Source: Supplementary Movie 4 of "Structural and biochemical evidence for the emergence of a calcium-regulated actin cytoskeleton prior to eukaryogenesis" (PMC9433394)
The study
The authors make two-domain gelsolin-like proteins (2DGels) from Asgard archaea, solve their structures bound to actin, and test in vitro and in human cells what they do to eukaryotic actin, with and without calcium.

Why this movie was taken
It tests Heim2DGel, from a Heimdallarchaeota genome, on single filaments. There are no cells: purified skeletal-muscle actin monomers (0.4 µM, 20% Alexa488-labelled) are put in polymerization mix containing ATP and methylcellulose, together with 32 µM Heim2DGel, and imaged by TIRF microscopy, which shows fluorescent filaments near the glass. Bright lines on the dark background are labelled actin; Heim2DGel is not labelled. Left panel: 1 mM EGTA (chelates calcium). Right panel: 1 mM CaCl2. The printed clock runs from 00:00:00 to 00:20:00, read here as 20 min; the methods give one image every 15 s. Filaments are already present in the first frame. No scale bar is visible.

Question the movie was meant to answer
How do actin filaments behave over time in the presence of Heim2DGel, and does this differ between EGTA and calcium?

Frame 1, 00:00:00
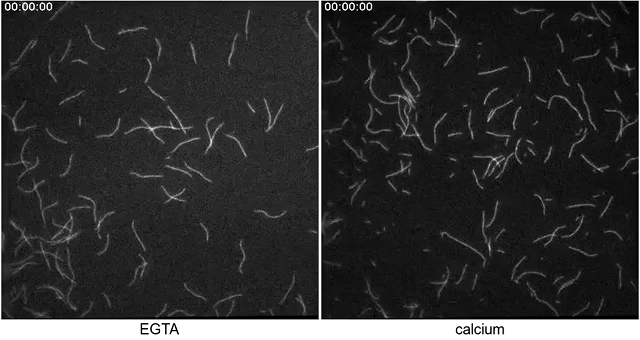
Actin monomers here assemble into polar helical filaments, adding ATP-actin mainly at the fast-growing barbed end. At 0.4 µM, actin is above the usual barbed-end critical concentration (about 0.1 µM) but near or below that of the pointed end, so free barbed ends should elongate slowly while spontaneous nucleation is rare. Methylcellulose holds filaments near the glass while letting them wriggle and meet. Eukaryotic gelsolin, when calcium opens it, severs filaments, caps barbed ends and can seed new ones. The experiment asks which of these, or other activities such as sequestering or bundling, Heim2DGel has, and whether calcium matters. At 32 µM it outnumbers actin 80-fold, so even weak binding could show.

Both conditions already contain separate, gently curved filaments, so neither calcium nor its absence has stopped assembly. With calcium, filaments look more numerous and include more short pieces and dots, which could reflect severing, extra nucleation or simply a different start time or field; one frame cannot decide. In EGTA, several filaments cross or meet in V and Y shapes, brighter where they overlap. With no branching factor added, these are probably chance contacts or early side-by-side pairing. Most filaments remain single, with no extensive bundling yet.

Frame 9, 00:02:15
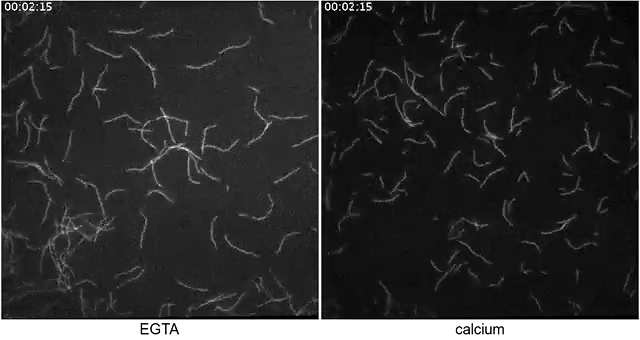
In EGTA, separate filaments are starting to associate. Near the centre, neighbours that had only crossed now lie partly alongside each other in a brighter, branched assembly. Filaments at the lower left, already crowded at the start, draw into a denser tangle, and some longer, kinked lines look like overlapping filaments joined in series. Heim2DGel probably helps hold sides together, since a protein with two actin-binding sites, or one that self-associates, could crosslink. Methylcellulose also crowds filaments together, so without an actin-only control this remains a guess. Subunit addition may contribute to length, but the filaments move too much between images to separate it from joining.

With calcium, some filaments are already grouped: one cluster toward the upper left and another near the centre hold their places for over a minute and a half while their members shift, then open out by the end. Elsewhere short filaments meet and part. Calcium therefore does not abolish contact. Meanwhile filaments dim, dots and short pieces become fewer, and the total visible filament falls by about a quarter. No filament is clearly seen to break, but severing is not excluded, because capped fragments can shrink away from their pointed ends. The losses could also reflect simple depolymerization, annealing, pairing, bleaching or drift out of the TIRF layer.

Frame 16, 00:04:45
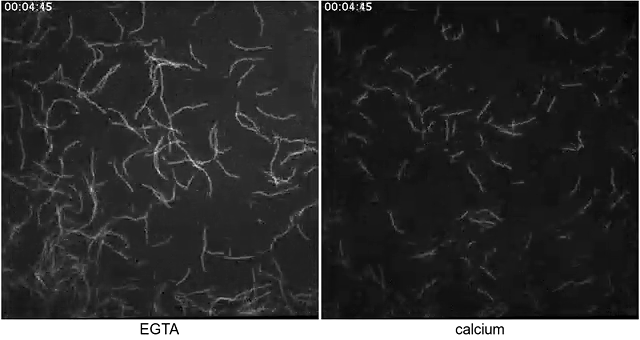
Actin mass is building up in EGTA and falling in calcium, so the two conditions are separating. In EGTA, monomers are probably still adding to barbed ends. The lines are longer and cover more of the surface, although filaments settling into the TIRF layer would add to this too. The central assembly keeps rearranging, its arms swinging and sliding while bright nodes hold, and it gains neighbours to form a loose network. These contacts look flexible rather than rigidly bundled. Methylcellulose crowding alone could cause this, so I was too ready to credit Heim2DGel with crosslinking.

With calcium, filaments become sparser and fainter, and their contacts do not build a network. Total visible filament is now little more than half of its starting amount, yet the filaments still resolved are only about 10–25% shorter than at the start, so whole filaments are being lost more than the survivors are shrinking. Shrinkage from ends could do this if the shortest filaments disappear completely. Calcium-bound Heim2DGel could be sequestering monomers, capping barbed ends, severing, or combining these. Filaments in EGTA dim much less, so bleaching is unlikely to explain everything, but filaments leaving the TIRF layer could add to the loss.

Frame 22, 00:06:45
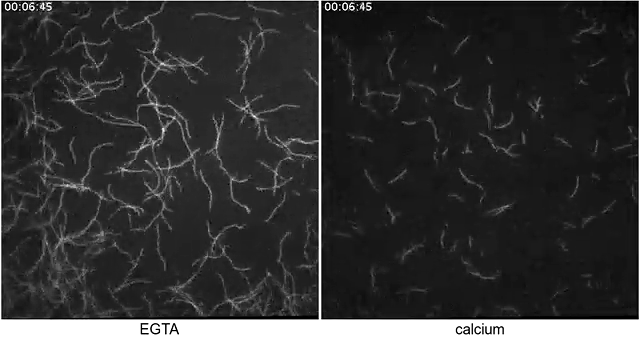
Filament-filament contacts in EGTA are turning into a connected network, faster than subunit addition alone could build it. Free barbed ends at 0.4 µM actin are expected to gain only about half a micrometre per minute (rate constants in PMC4375888), so the long lines are probably mostly several filaments overlapping. Filaments now converge on bright nodes with splayed arms, including a new star toward the upper right, and one side-by-side segment left of centre lasts through several images. Other contacts reorganise: the central filaments draw together into a bright strand, then partly spread apart. Such weak, reversible attraction fits methylcellulose crowding, loose crosslinking by Heim2DGel, or both.

With calcium, the loss is slowing: filament number still edges down, but the lengths of those that remain now change little. They may be near a balance of gain and loss, with barbed ends capped or few monomers available. Short filaments still meet, and small stars gather briefly near the upper edge of the population, but none grows into a network. Being short and sparse could itself prevent networking, so calcium need not abolish crosslinking directly.

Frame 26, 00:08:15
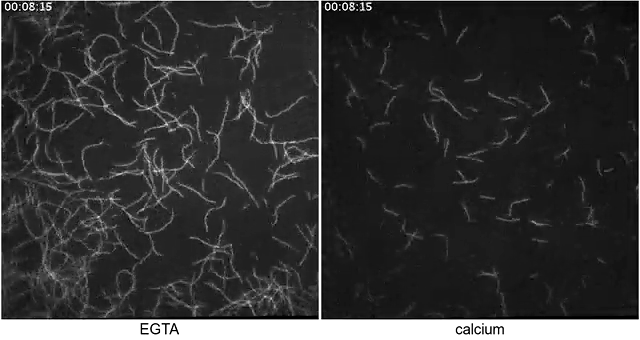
In EGTA, filaments keep changing partners instead of locking into bundles. The bright side-by-side segment left of centre loosens into separate, roughly parallel filaments, the star toward the upper right collapses to a small knot, and another star at upper left forms and splays apart within about a minute. The central filaments pull out of their connected strand, then several line up briefly side by side. "Connected network" was therefore too strong: these are short-lived contacts, probably weak attractions that thermal wriggling can undo. The mat at lower left grows denser, through elongation, filaments settling near the glass, or both.

With calcium, filaments remain short and sparse, with no clear further loss. Several near the centre come close enough to form a chain, then are separate again, so these meetings leave no lasting end-to-end joining. Caps on barbed ends would block both annealing and growth there, so capping by calcium-bound Heim2DGel is a reasonable guess, though a depleted monomer pool could also explain the stalled growth.

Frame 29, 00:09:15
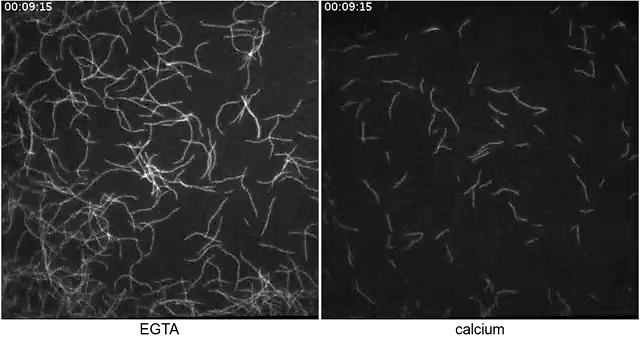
In EGTA, filaments that were loosely side by side near the centre are drawing into a compact star. Over the minute they first cross at one bright node, hold that contact while their arms swing, then gather more filaments into it. Smaller stars also tighten at upper right. My description of all contacts as short-lived was too sweeping: this central group loosens and regathers but does not disperse. Depletion by methylcellulose should favour alignment along the whole length, so crossings at wide angles, with arms left splayed, hint at point-like crosslinks, possibly Heim2DGel bridging filaments. Simple entanglement of longer filaments could look similar.

With calcium, filaments remain short and sparse, without clear net growth or loss. A few now lie side by side near the centre and others form a chain, but no star appears. They can therefore still meet, and their shortness and low number may be enough to prevent clustering. Stalled growth remains consistent with capping or monomer sequestration.

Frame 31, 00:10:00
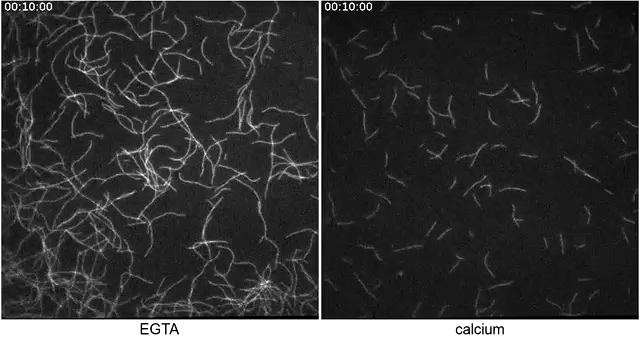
In EGTA, the contacts between filaments loosen again without the filaments dispersing. The central star first pulls in to a narrow, bright strand, then relaxes within about 30 seconds into a looser sheaf of curved, partly parallel filaments. The two stars toward the upper right likewise give way to a long, loosely side-by-side strand. The wide-angle crossings I took as hints of point-like crosslinks therefore do not last, which weakens that reading. Any bridges by Heim2DGel must let go or slide quickly, and methylcellulose crowding plus entanglement could explain the same cycling. A radiating cluster does persist at lower right, where filaments are denser, so local filament density probably helps keep clusters together.

With calcium, filaments remain short, sparse and mobile, without clear net growth. A few line up into a longer composite right of centre, but its uneven brightness suggests overlap rather than annealing. This still fits capped barbed ends or too few available monomers, and does not separate the two.

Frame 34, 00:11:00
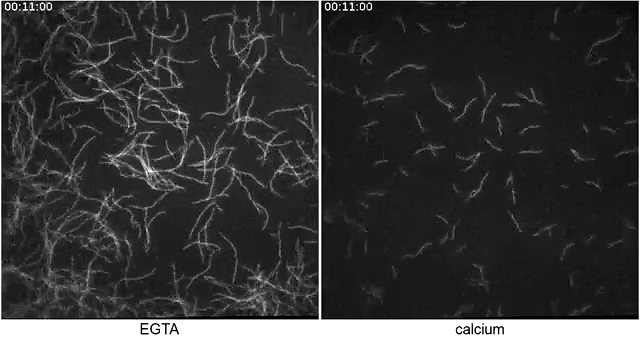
In EGTA, the filaments keep redistributing among contacts, but the central group and the lower-right cluster both hold. The central group's loose sheaf regathers into several partly aligned filaments that meet at a bright node, while the long composite strand beside it loses its connection toward the right and its filaments join neighbouring groups. The radiating cluster at lower right loses its clean radial arms within about 30 seconds, yet filaments still converge on a bright core in the same place, so high local density probably does help to keep a cluster together even as its members rearrange. Partial alignment with rapid exchange fits weak attraction from methylcellulose, with or without short-lived Heim2DGel bridges.

With calcium, filaments stay short, with no clear net growth. A few right of centre tighten into a small star, open within about 15 seconds into a crossed chain, and have mostly parted by the end. Contact is therefore possible, but short filaments probably overlap too little to hold one another for long. The dimmer filaments near the edges look defocused, so they are not good evidence of disassembly.

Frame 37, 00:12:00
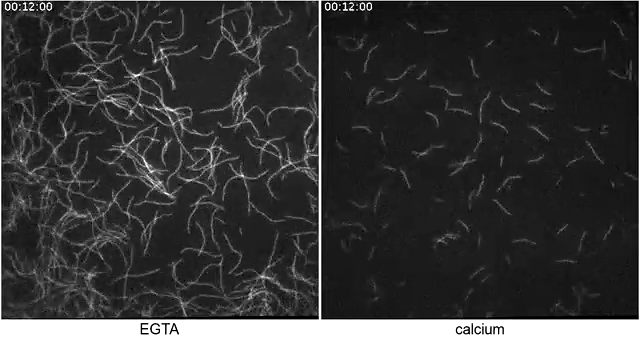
In EGTA, the central filaments are aligning along their sides while staying together, so this group is now more like a loose bundle than a star. Over the minute its splayed arms draw into a spindle of roughly parallel filaments, which then tapers to a shared tip at its lower right. Individual filaments remain resolvable within it, so they are not tightly packed. Lengthwise alignment is what methylcellulose depletion should favour, since it maximises overlap; in other work methylcellulose alone bundles actin above about 0.2% (PMC2443286). Short-lived Heim2DGel bridges could add to it, but this movie cannot separate the two. Elsewhere contacts still exchange: filaments above the centre regroup into a new bright crossing, while the lower-right cluster keeps its bright core as its arms rearrange. "Rapid exchange" therefore describes the sparser surroundings better than these two groups, which have held together for several minutes.

With calcium, filaments stay short and mostly single, without clear net growth. A cross of filaments near the centre comes apart within about 30 seconds, again suggesting that short filaments hold one another poorly.

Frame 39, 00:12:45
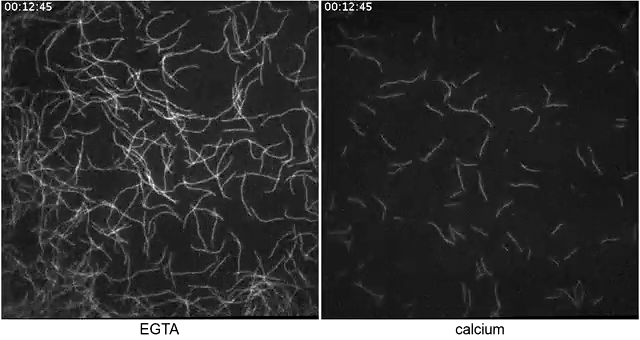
In EGTA, side-by-side association is spreading from the central bundle to its neighbours. Filaments above the centre, which crossed at a bright node, align into a long strand of nearly parallel filaments, and by the end this strand meets a filament reaching out from the sheaf on the right. Closing that gap within 45 seconds is too fast for subunit addition alone, so the filaments probably moved and overlapped. The central bundle loosens and then narrows toward its lower-right tip, with single filaments still resolvable along it. Its members probably slide past one another while staying together, which fits weak attraction along their sides from methylcellulose, with any Heim2DGel bridges being short-lived.

With calcium, several filaments near the centre line up into a winding chain, and other pairs overlap end to end. Such chains have come apart before, so this is not yet evidence of annealing. Some filaments look slightly longer, but sharper focus or overlap could explain that, so sustained growth remains unproven.

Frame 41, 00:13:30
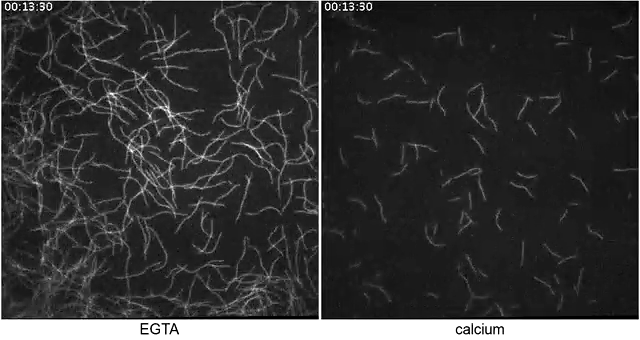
In EGTA, the side-by-side alignment is giving way again to filaments gathered at nodes, so I overstated it as spreading. The long strand above the central bundle loses its link to the right-hand sheaf and reorganises into groups meeting at two bright crossings with splayed arms. The central bundle stays together, but its tight point moves. Its lower-right tip opens within about 15 seconds as the upper-left part narrows and brightens, and the filaments then fan out from that end. The shared tip was therefore not a fixed junction. Filaments probably slide or let go at one contact while overlap holds them at another, as expected from weak methylcellulose attraction and entanglement, with any Heim2DGel bridges turning over quickly.

With calcium, the winding chain near the centre has come apart within 15 seconds, so it was overlap rather than annealing. Filaments regroup into a small loop there but remain short and sparse, without clear net growth, still consistent with capped barbed ends or scarce available monomer.

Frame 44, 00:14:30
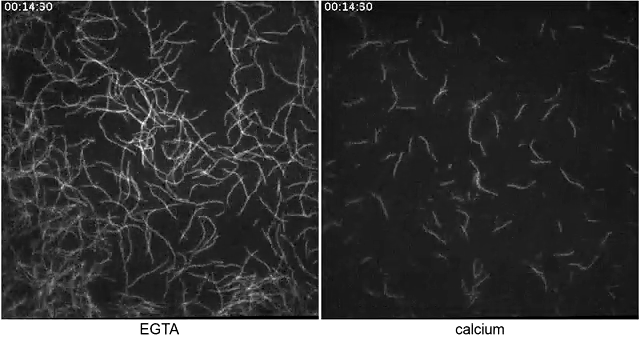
In EGTA, the central bundle is breaking up, so weak attraction along filament sides did not hold it as a lasting unit, as I had suggested. Its upper-left end first pinches into a bright node while the fanned filaments below thin out and spread into the surroundings. By the end, the remaining filaments form a tangle with the group above, with arcs and small loops near the new crossings. The star toward the upper right tightens and then opens again. Filaments are probably swapping neighbours as they slide, which argues against stable Heim2DGel crosslinks but not against brief ones. The loops may be several overlapping curved filaments rather than single filaments bent tightly.

With calcium, filaments remain short and sparse. Near the centre, two that lay side by side give way to a longer, winding line still present at the end. This could be overlap or annealing, so it does not yet rule out capped barbed ends.

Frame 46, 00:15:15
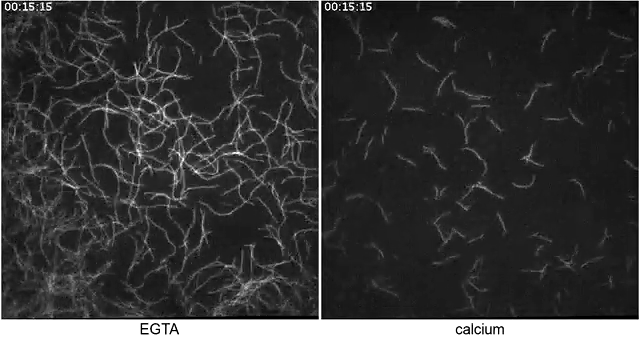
In EGTA, the central filaments are spreading into an open mesh while staying linked. They first sweep into wide arcs around a bright crossing, with a tapered strand below. By the end, that strand has come apart and the arcs have become several smaller crossings, while a new side-by-side strand forms toward the right-hand sheaf. A curved segment beside the lower node appears to last throughout. Since actin resists bending, neighbours or glass contact may be holding it. Contacts therefore seem to differ in lifetime, but entanglement in methylcellulose could explain this without Heim2DGel bridges.

With calcium, the winding line near the centre opens within the first 15 seconds into two touching pieces, so it was probably overlap, not annealing. The bright, kinked group just below it spreads into a small star and then a Y-shaped junction, holding its place to the end, so short filaments can stay in contact for longer than the chains have. Filaments otherwise regroup into short curves and small crossings but remain sparse, without clear net growth. This still fits capped barbed ends or scarce available monomer.

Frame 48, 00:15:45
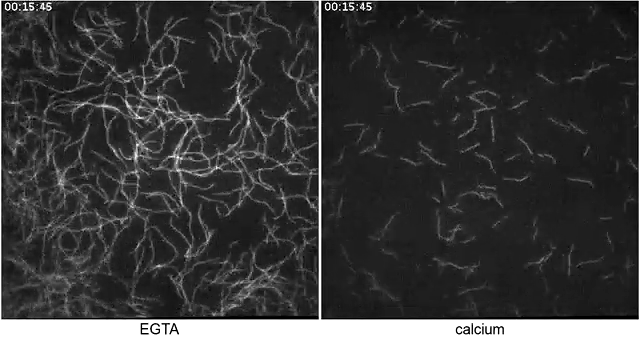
In EGTA, the open mesh is drawing part of its length back into side-by-side strands, while several of its junctions stay in place. Filaments that splayed from the star toward the upper right fold into a narrow upright strand, and others line up through the lower of the central crossings. That crossing, its neighbour to the left and the star's core keep nearly the same positions over 30 seconds as their arms swing. Contacts at these sites therefore probably outlast the alignment around them. Entanglement or sticking to the glass could hold a site, as could a local group of Heim2DGel bridges, and individual filaments may still be exchanging there. Subunit addition is too slow to explain such rearrangement.

With calcium, the Y-shaped junction below the centre becomes a compact knot and then an arched group at the same place, so this contact has lasted more than a minute. The curved filaments above it give way to mostly straight pieces and a new angular cluster. Visible filament has begun to rise, to roughly a quarter above its level at 12:00–13:45, while single filaments have not lengthened. Newly seeded or newly landed filaments fit that better than elongation, and capped barbed ends could keep each one short.

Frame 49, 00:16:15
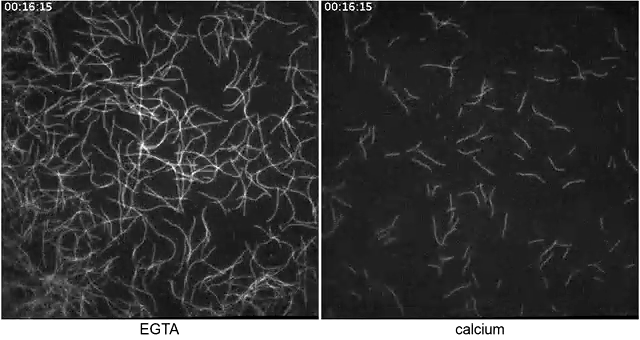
In EGTA, filaments are leaving their side-by-side strands while two central contact sites hold, so alignment again proves shorter-lived than some crossings. The thick strand running in from the left frays into separate, roughly parallel filaments. The narrow upright strand toward the upper right splays into curved arms, and the filaments that reached toward it from the centre curl back, leaving a gap. The left-hand central crossing, by contrast, tightens into a bright star, and a strand now runs from it to the lower crossing, which has barely moved. This strengthens the idea that certain sites outlast the alignment around them. Entanglement, sticking to the glass or local Heim2DGel bridges could each anchor them, and a site can persist while its filaments exchange.

With calcium, the angular cluster near the centre collapses into a small, partly aligned group, and the arched group below it, which had outlasted earlier contacts, separates into short, upright pieces. Filaments still meet and part. There is now about 30% more visible filament than at 12:00–13:45, without longer single filaments. Capped barbed ends still fit the constant length, but the gain in number needs new filaments from nucleation or from solution, and is hard to reconcile with ever-tighter monomer scarcity.

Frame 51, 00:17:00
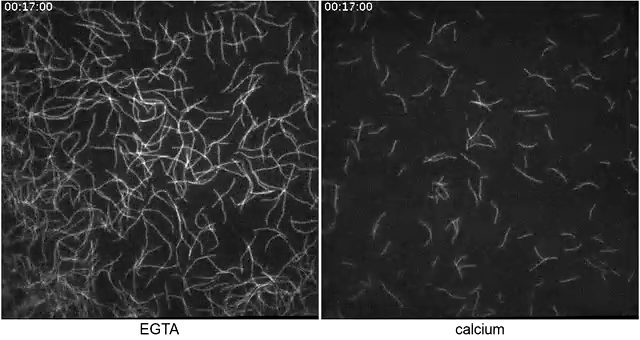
In EGTA, the central contact sites are loosening too, so the persistence I gave them was overstated. Within 15 seconds the left-hand star opens into a looser crossing with curved arms, and the strand joining it to the lower crossing disappears. By the end a thin line again runs between the two areas, but both are open meshes of single filaments, and a sharply angled strand with a loop lies above them. Filaments can therefore leave even these sites, which weakens permanent glass attachment or stable Heim2DGel bridges as anchors. Entanglement probably keeps the filaments as neighbours while they exchange contacts. Side-by-side pairing also moves: an upright strand forms on the right, then gives way to wavy, parallel filaments lower down.

With calcium, a small star forms left of centre, a triangular branched group gathers above and to its right, and further filaments cross above that. Contacts become easier to find as filaments become more numerous, about a third above the 12:00–13:45 level, while most stay short and single. That supports low filament number, rather than a loss of attraction in calcium, as the reason networks fail to form. Capping would still explain why the individual filaments are no longer than before.

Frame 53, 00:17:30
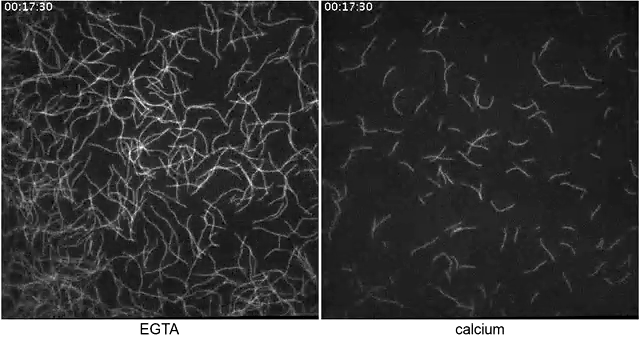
In EGTA, the left-hand central contact site regathers while the lower one disperses, so the two do not share a fate. The left-hand filaments draw back into a compact star within 15 seconds, then wrap into a bright node with curved filaments and a small loop beneath it. I therefore dismissed persistence too broadly: this site can loosen and recover, probably because entangled filaments stay close enough to meet again. The lower crossing opens into a mesh of single filaments, and the angled strand above gives way to wide arcs, with a new star forming beyond them. Such recovery could come from entanglement in methylcellulose or from brief Heim2DGel bridges re-forming, but permanent crosslinks are not needed.

With calcium, the small star left of centre loosens into separate crossings, while the triangular group loses its triangle but stays together as a branched group of several filaments in the same place. Several filaments toward the upper right line up into an angular chain. Earlier chains separated, so overlap is likelier than annealing. Most filaments stay short, though more numerous than at their lowest, so growth restricted by capping, with new filaments still arriving, fits best.

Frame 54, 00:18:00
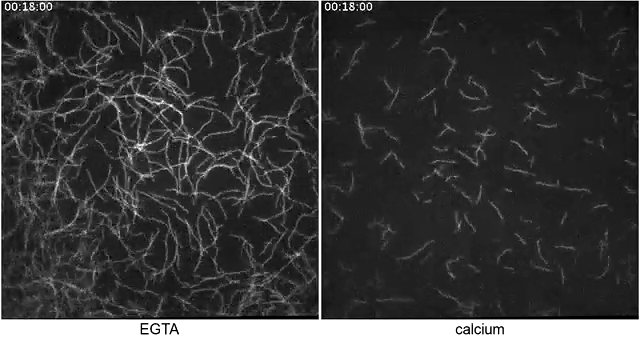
In EGTA, filaments are drawing back into strands that link neighbouring contact sites, so this part of the population is again more connected. The wide arcs above the central star give way to a bright, angular strand of overlapping filaments, which bends down toward a node right of the star. Its sharp bend probably marks where filaments overlap, since a single actin filament resists such tight bending. The star's core stays in place, although the loop beneath it opens and its arms rearrange. This strengthens the case for a locally held site, through entanglement, glass contact or brief Heim2DGel bridges. The star beyond the arcs loosens, its filaments spreading into curves and a loose parallel group, so association remains reversible.

With calcium, the angular chain toward the upper right has separated into short pieces and small crossings, again favouring overlap over annealing. The branched central group stays, in rearranged form. A longer, straight line appears right of centre, but it is probably two filaments nearly end to end. Visible filament remains about 40% above its 12:00–13:45 level, through more filaments rather than longer ones.

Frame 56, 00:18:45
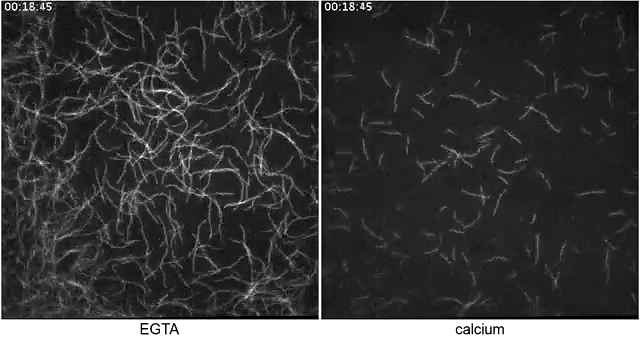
In EGTA, the central contact site is giving way again, so the case I made for a locally held site is weaker. Its compact star first widens into a double bright node within 15 seconds, then opens over the next 30 into a loose crossing of separate filaments. The angular strand above loses its bend early, and its filaments spread into sweeping arcs and loops around one short, bright side-by-side segment. New parallel pairs form to the lower right. Filaments are probably sliding and swapping partners within an entangled population, which needs only weak methylcellulose attraction, with or without brief Heim2DGel bridges.

With calcium, the long line right of centre is replaced within 15 seconds by two shorter pieces. Overlapping filaments parting is likeliest, given earlier chains, but severing cannot be excluded. The branched group near the centre takes in more filaments and widens, and it is still there in rearranged form 30 seconds later. It has occupied roughly the same place since about 17:00, so short filaments can keep a cluster going once enough of them are near. Single filaments are no longer than before, so elongation remains unproven even though their number has risen.

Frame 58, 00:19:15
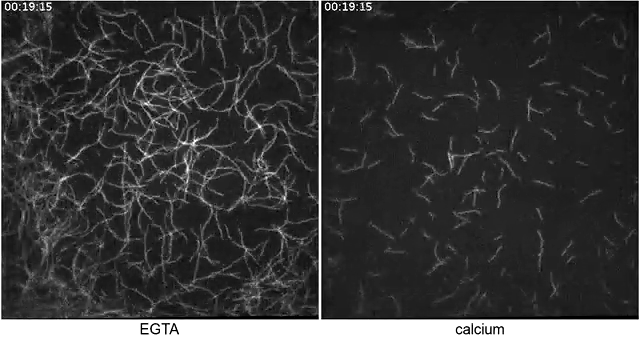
In EGTA, filaments are gathering at a new contact site rather than returning to the old one. Right of the former central crossing, several first line up into an upright strand within 15 seconds. Over the next 15, a compact star with radiating arms forms at its upper end, while the strand persists below in rearranged form. The old crossing thins to a few filaments, and the short side-by-side segment within the arcs above breaks up. Nodes therefore arise wherever entangled filaments happen to meet, which further weakens a special anchored site. Weak methylcellulose attraction is enough to explain this, though brief Heim2DGel bridges could contribute. Curved filaments also outline a wide ring to the lower right, probably several overlapping rather than one bent filament.

With calcium, the branched central group stays together while its members rearrange: it becomes a comb of short filaments along a common line, then within 15 seconds an angular cluster with a bright core. Clusters here are small, but this one has now lasted about two minutes, so calcium does not prevent filaments from holding together. Single filaments stay short, which still fits capped barbed ends, with the rise in number supplied by nucleation or landing.

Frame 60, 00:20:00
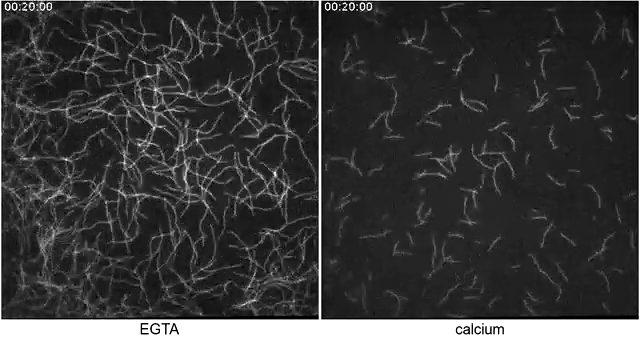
In EGTA, the newest contact site is already dispersing, as expected if nodes form wherever entangled filaments happen to meet. The compact star right of the former central crossing opens within 30 seconds into a mesh of separate filaments, and the wide ring to the lower right disappears, so it was several overlapping filaments. By the end, upright filaments again lie side by side near the old strand, and those above have shifted from arcs into loose, roughly parallel runs, although motion blur may exaggerate their alignment. Individual filaments remain resolvable, so 20 minutes has produced a dense, mobile population but no stable bundles. Any Heim2DGel bridges must be brief.

With calcium, the angular cluster draws into a compact knot that is still present at the end, beside a hooked group that lasts at least 15 seconds. Visible filament has climbed to about half again its 12:00–13:45 level, yet it is only about three-quarters of what was there at the start and less than a quarter of that in EGTA, and single filaments have not lengthened. Calcium therefore accompanies much less filament accumulation, probably through capping, sequestration or severing by Heim2DGel; without actin-only controls, this movie cannot choose among them.

